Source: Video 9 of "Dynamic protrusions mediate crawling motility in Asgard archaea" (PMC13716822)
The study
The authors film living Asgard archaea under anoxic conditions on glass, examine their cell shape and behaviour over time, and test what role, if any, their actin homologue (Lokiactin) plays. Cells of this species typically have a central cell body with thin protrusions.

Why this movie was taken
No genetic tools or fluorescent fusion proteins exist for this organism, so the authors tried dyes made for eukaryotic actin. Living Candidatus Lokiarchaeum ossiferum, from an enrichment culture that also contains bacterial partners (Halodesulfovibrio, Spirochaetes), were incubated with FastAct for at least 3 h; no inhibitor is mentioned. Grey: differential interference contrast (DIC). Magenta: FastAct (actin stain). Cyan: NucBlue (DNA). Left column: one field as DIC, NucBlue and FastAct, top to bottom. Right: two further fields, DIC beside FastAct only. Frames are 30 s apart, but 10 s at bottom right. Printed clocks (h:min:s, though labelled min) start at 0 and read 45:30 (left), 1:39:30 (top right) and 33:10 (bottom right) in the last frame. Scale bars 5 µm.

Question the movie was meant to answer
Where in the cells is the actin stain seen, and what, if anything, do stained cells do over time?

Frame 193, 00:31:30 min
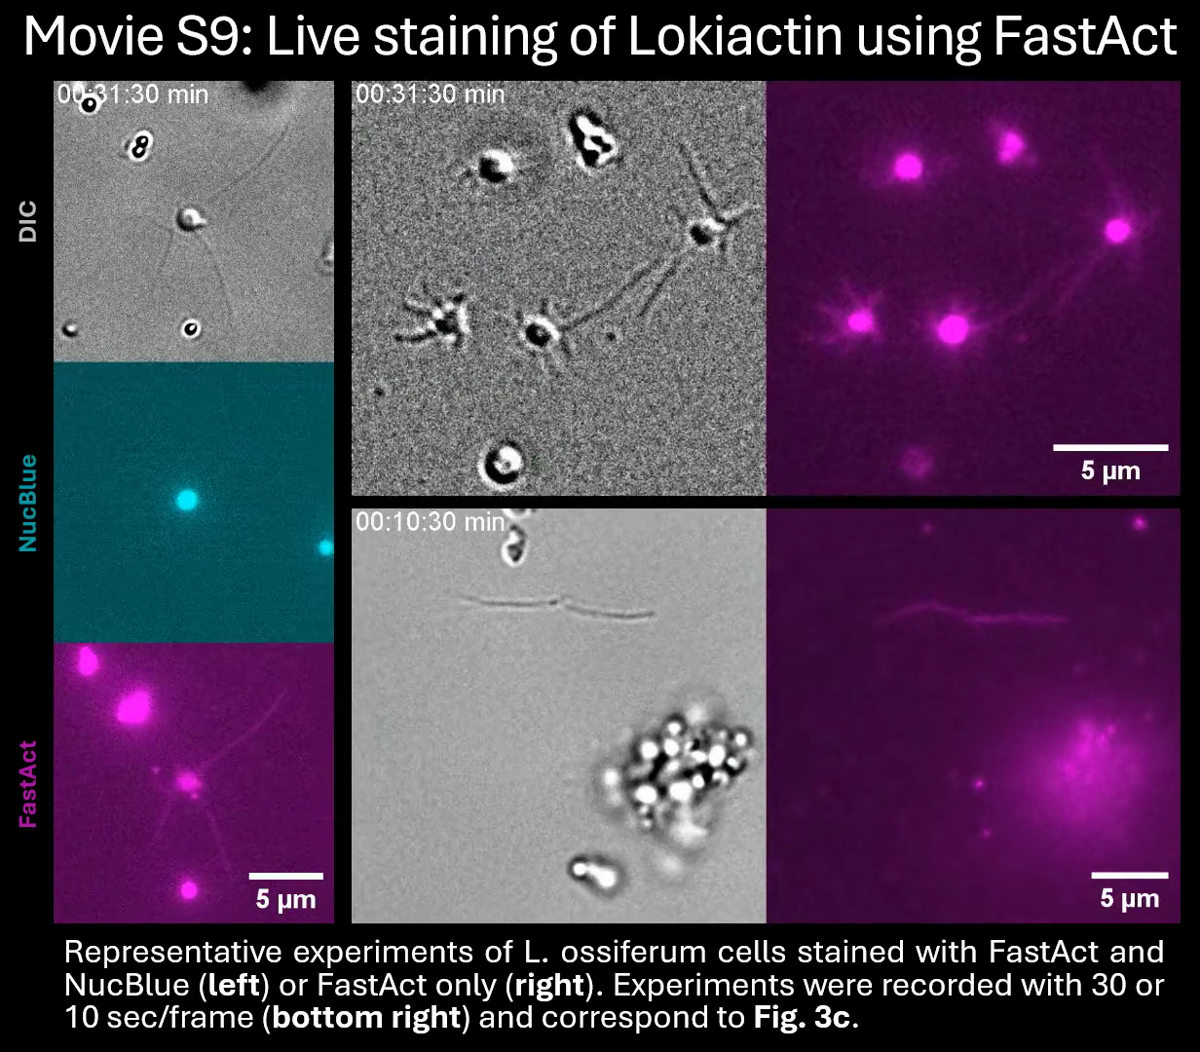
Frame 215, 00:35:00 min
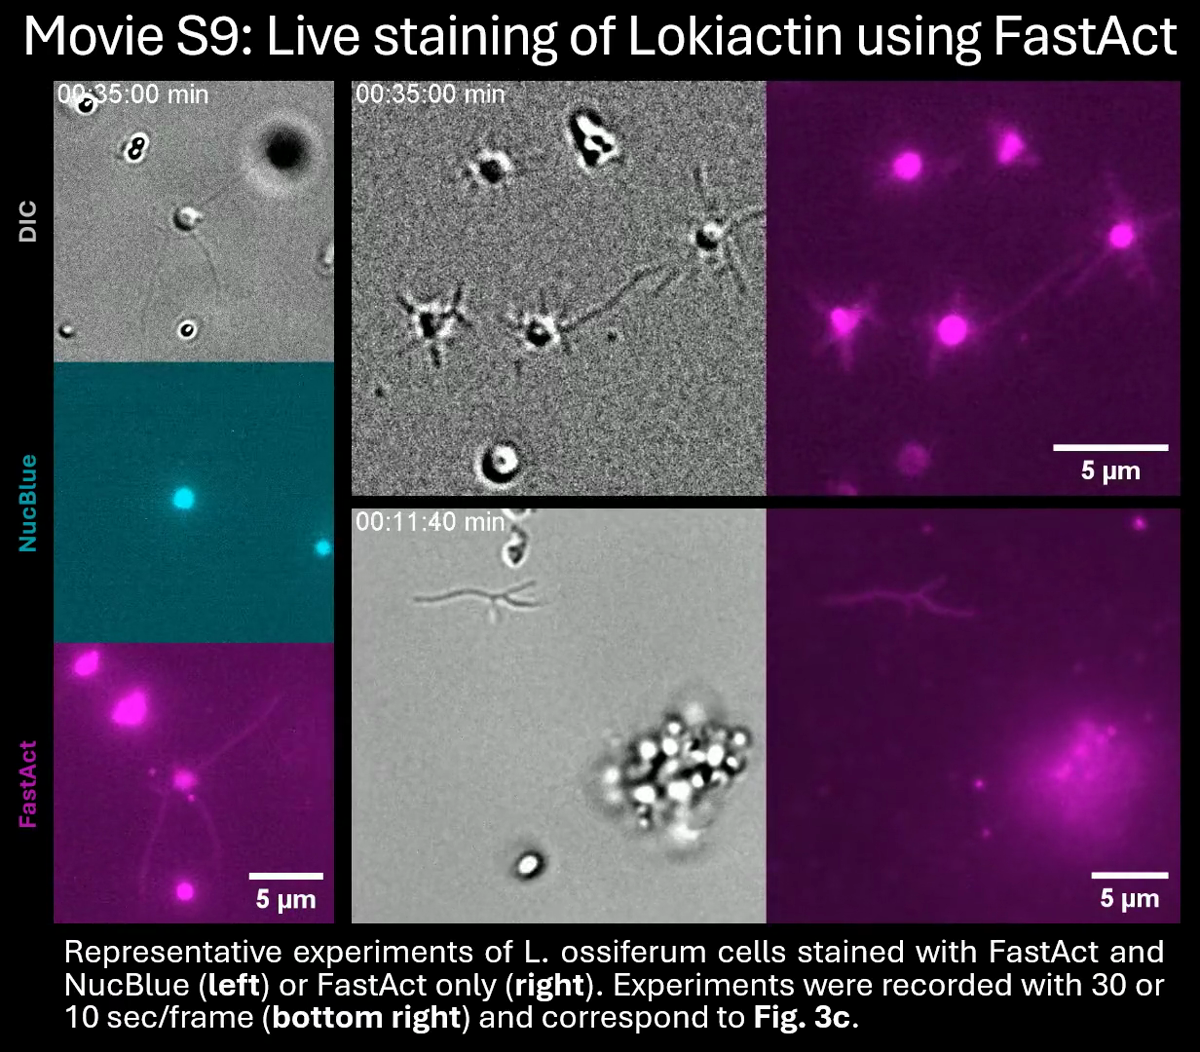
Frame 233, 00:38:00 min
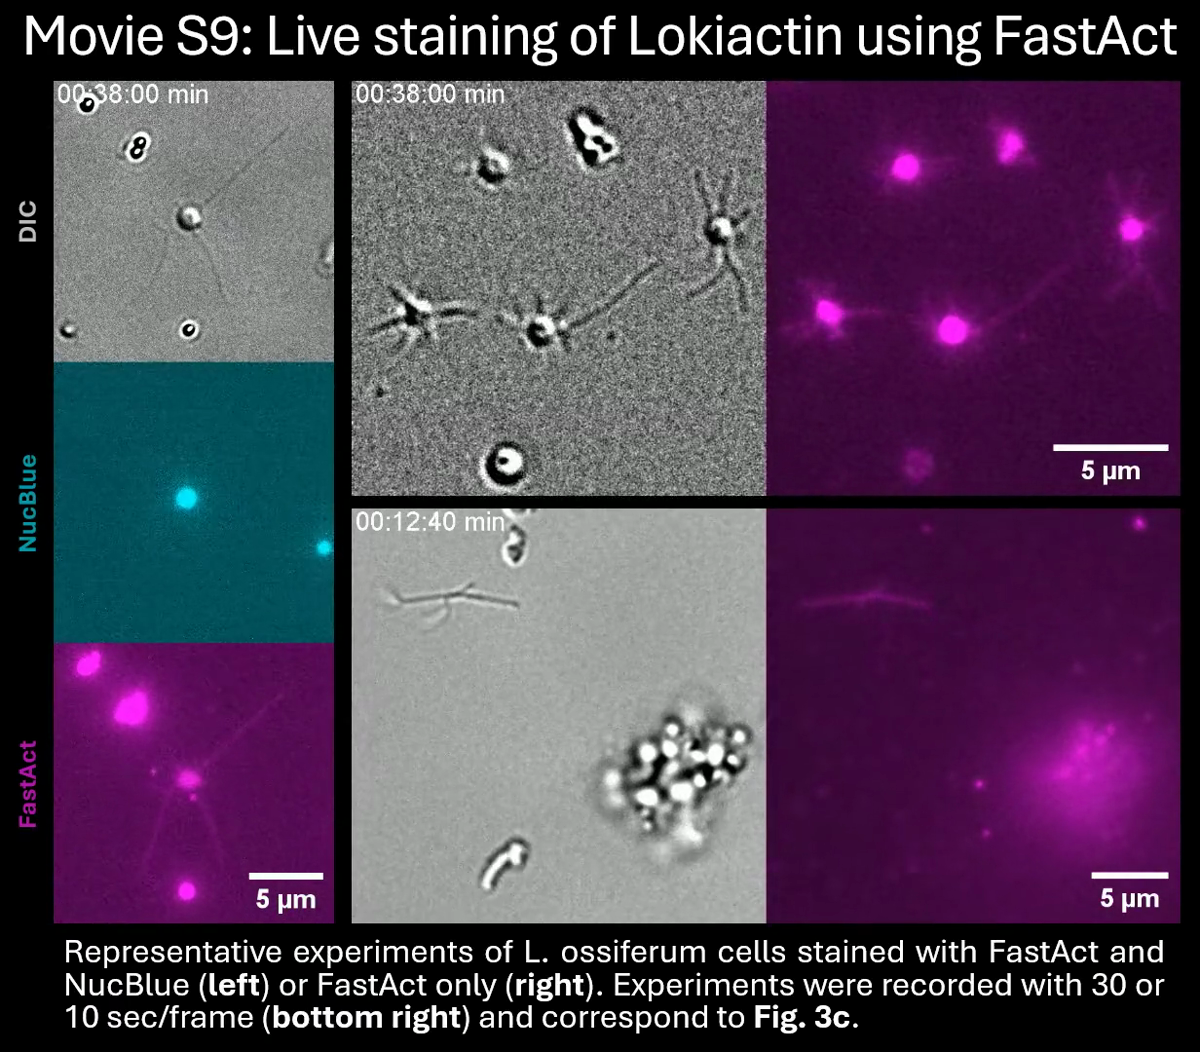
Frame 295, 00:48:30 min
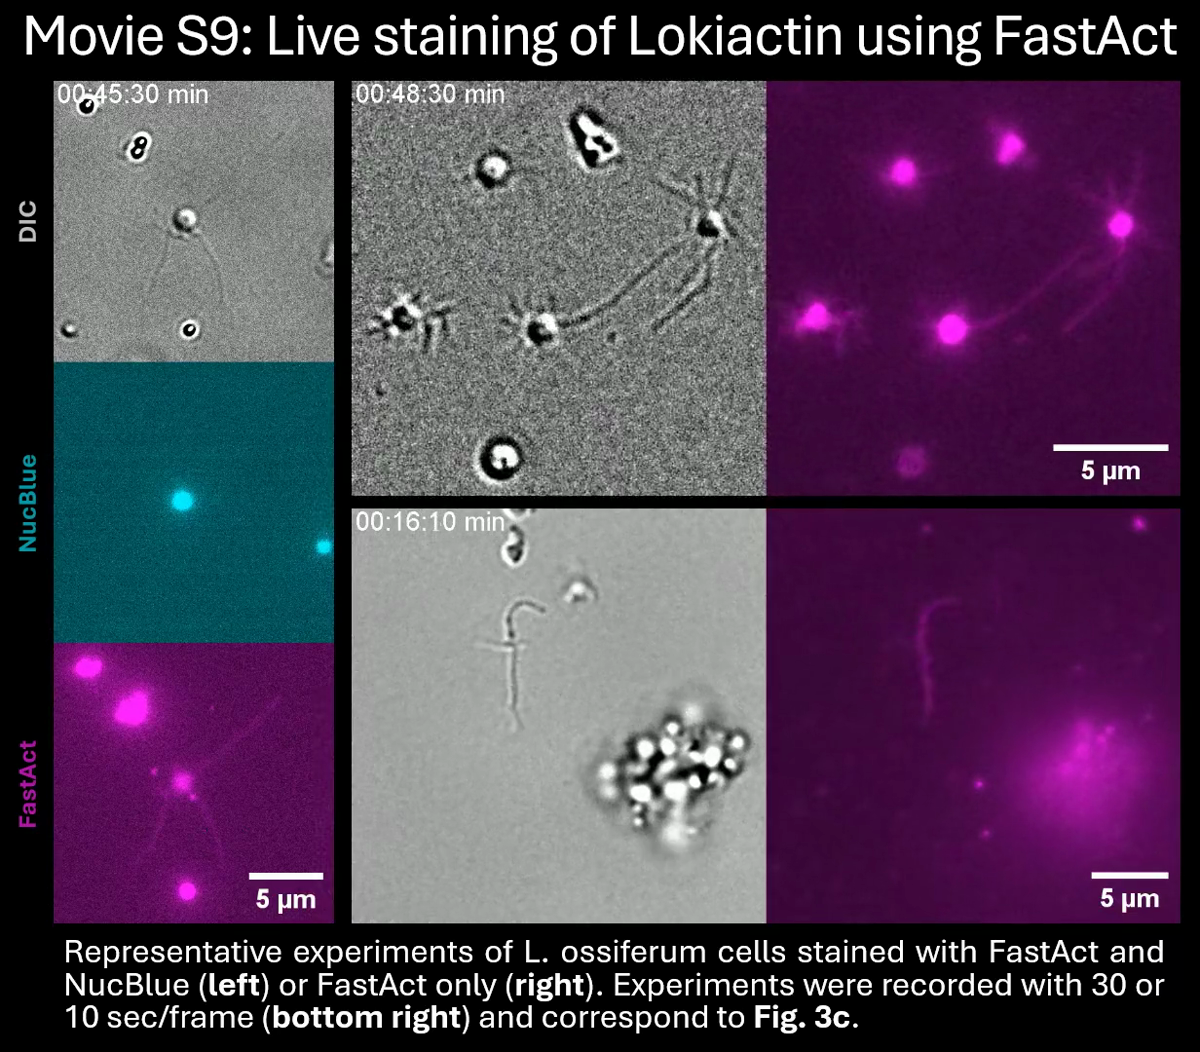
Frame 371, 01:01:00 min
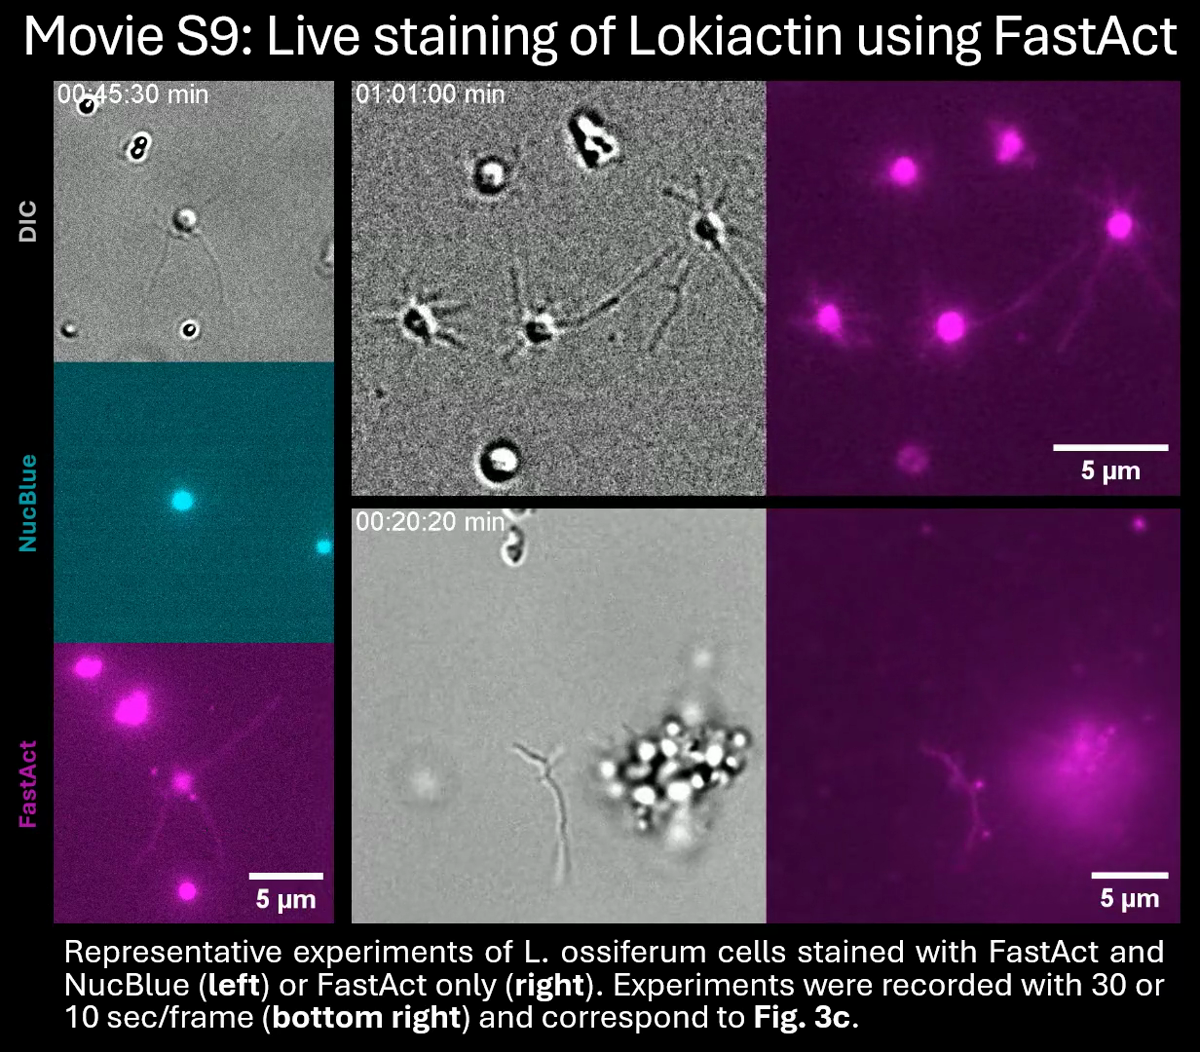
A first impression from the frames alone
A DIC-dark bead moves both ways along an arm. Seen: a dark bead moves outward along the neighbour's arm from about 1.7 to 3.2 µm (41:00-44:30) and back to about 2 µm by 48:30. Near 54:30 two bead positions coexist, then one sits steadily about 3.5 µm out. No obvious FastAct peak marks it. Known: other work describes bulbous expansions on these protrusions. Inference: a travelling membrane swelling, cytoplasm or vesicle-like cargo, or a crossing point of two overlapping arms. Bidirectional movement at under 1 µm per minute would be notable in an archaeal protrusion. A bead without a FastAct peak would suggest material other than a local filament accumulation.

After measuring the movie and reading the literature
Dark bead shuttles along an archaeal cell's arm
On one arm of one archaeal cell a dark spot moves out and back once over about 1.5 µm; what it is was not tested, but in a faster movie a similar spot is a short side branch seen end-on, so a small side arm or a swelling is more likely than cargo.

What this bead is could not be tested: there is no membrane marker or focus stack, and sampling is 30 s. The figures showing this experiment could not be viewed. What follows is one excursion on 1 arm of 1 cell.

Lokiarchaeum cells grow, branch and retract thin arms. The first reader saw a dark bead travel both ways along one and proposed a swelling or cargo without actin stain.

The movement is real. I recovered all 200 acquisitions, traced the arm and built a kymograph. A compact spot appears 1.8 µm from the body centre at 40.5 min, reaches 3.35 µm at 44 min, and is back near 2.2 µm by 47 min. Its score passes the pre-bead 95th percentile in 28 of 29 acquisitions, but the largest pre-bead value in only 5. A second, static spot sits near 3.7 µm, clearest from 56 to 70 min. Net speed is about 0.4 µm/min, with single steps up to 1.8.

The stain claim is half right. After correcting a 5-pixel offset, the static bead has a FastAct peak of +5.7±0.55, in 97% of 29 acquisitions; controls reach at most +1.3. The mobile bead has none at 40.5-43 min, a weak one on the outward run, and +3.2±1.1 at 46-54 min.

Supplementary Video 3, filmed faster and unstained, offers one clue. One side branch there alternates with a compact dot on the arm: the dot is strongest when side signal is low, the branch emerges on the other side later, and its base shifts by about a micrometre. In Video 4 one cell's spot opens into knobs. In the main movie a knob, at times stalked, stands beside the same cell after the long arm has gone. I infer a short side arm or second arm tip at about 50%.

Several results go against that. By eye the bead never opens sideways in about 60 acquisitions. At 46-54 min FastAct falls from about 25 behind the bead to 15 beyond, as for two arms, but DIC shows no such step; on the outward run FastAct does not double either. A travelling bulge therefore stays open at about 35%. Debris is possible; a crossing with the neighbour's arm is excluded for the mobile bead only.

The text read and the word-searched supplements mention no such bead. The nearest paper opened, PMC9834061, shows bulbous expansions and branching in fixed or frozen cells of this species. What is left as new is a single live out-and-back movement, unproven in nature.

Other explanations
1) Travelling swelling of membrane/cytoplasm in one arm, about 35%. For: compact, stays on axis, DIC shows no second arm behind the mobile bead, FastAct and DIC both rise at the static bead (DIC 85 v about 30, FastAct 19 v about 12); bulbous expansions exist in this species (PMC9834061). Against: no membrane or volume marker; no FastAct excess at 40.5-43 min, where a swelling should show some; FastAct step behind the bead at 46-54 min; the one resolved dot in Video 3 is a branch.
2) Particle or debris on the arm, about 10%. For: a stationary dark particle nearby also takes up FastAct. Against: that particle stays put; the bead appears near the arm base and reverses; spots recur on the same arm.
3) Crossing with the neighbour's arm, about 4%. Mobile bead: clear background separates the right cell's arms from it at 43-45.5 min. Static bead: not excluded; the right cell's arm touched the long arm further out at 49-54 min and the arm beyond the bead is fainter.
4) Noise, focus or compression, about 1%: 28 of 29 acquisitions above the pre-bead 95th percentile.

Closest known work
Nearest opened: PMC9834061, same species, SEM and cryo-tomography: protrusions 'frequently branching or expanding into bulbous structures', blebs, constrictions, ribosomes in protrusions, internal compartments in only two instances. Same: bulges on these arms. Left as new: one live out-and-back movement of such a spot, of unproven identity.
PMC13716822 (opened, source): branching, growth and retraction at 1.5±0.6, 2.0±0.7 and 11.4±6.1 µm/min, which cover the bead's steps; no beads described in the text read.
Abstract or search opening only: PMC11316595 and PMC7015854 (P. syntrophicum vesicles, chains of blebs, protrusions), PMC7838353 (Haloferax bridges with continuous cytoplasm), PMC6334941 and PMC13410376 (transport along membrane tubes in theory and in amoebae).

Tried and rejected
First kymograph (moving body centre, no registration) too noisy to use. 'No FastAct peak' rejected for the static bead, kept for the mobile bead at 40.5-43 min. Crossing with the neighbour rejected for the mobile bead only. A parallel second arm as sole explanation: not supported in the outward run (FastAct) nor by DIC at 46-54 min. Free-swinging branch as in Video 3: not seen here. Not run: directed versus diffusive motion (one excursion, 30 s sampling); off-shaft branch score in the main movie; bead search on all other arms.

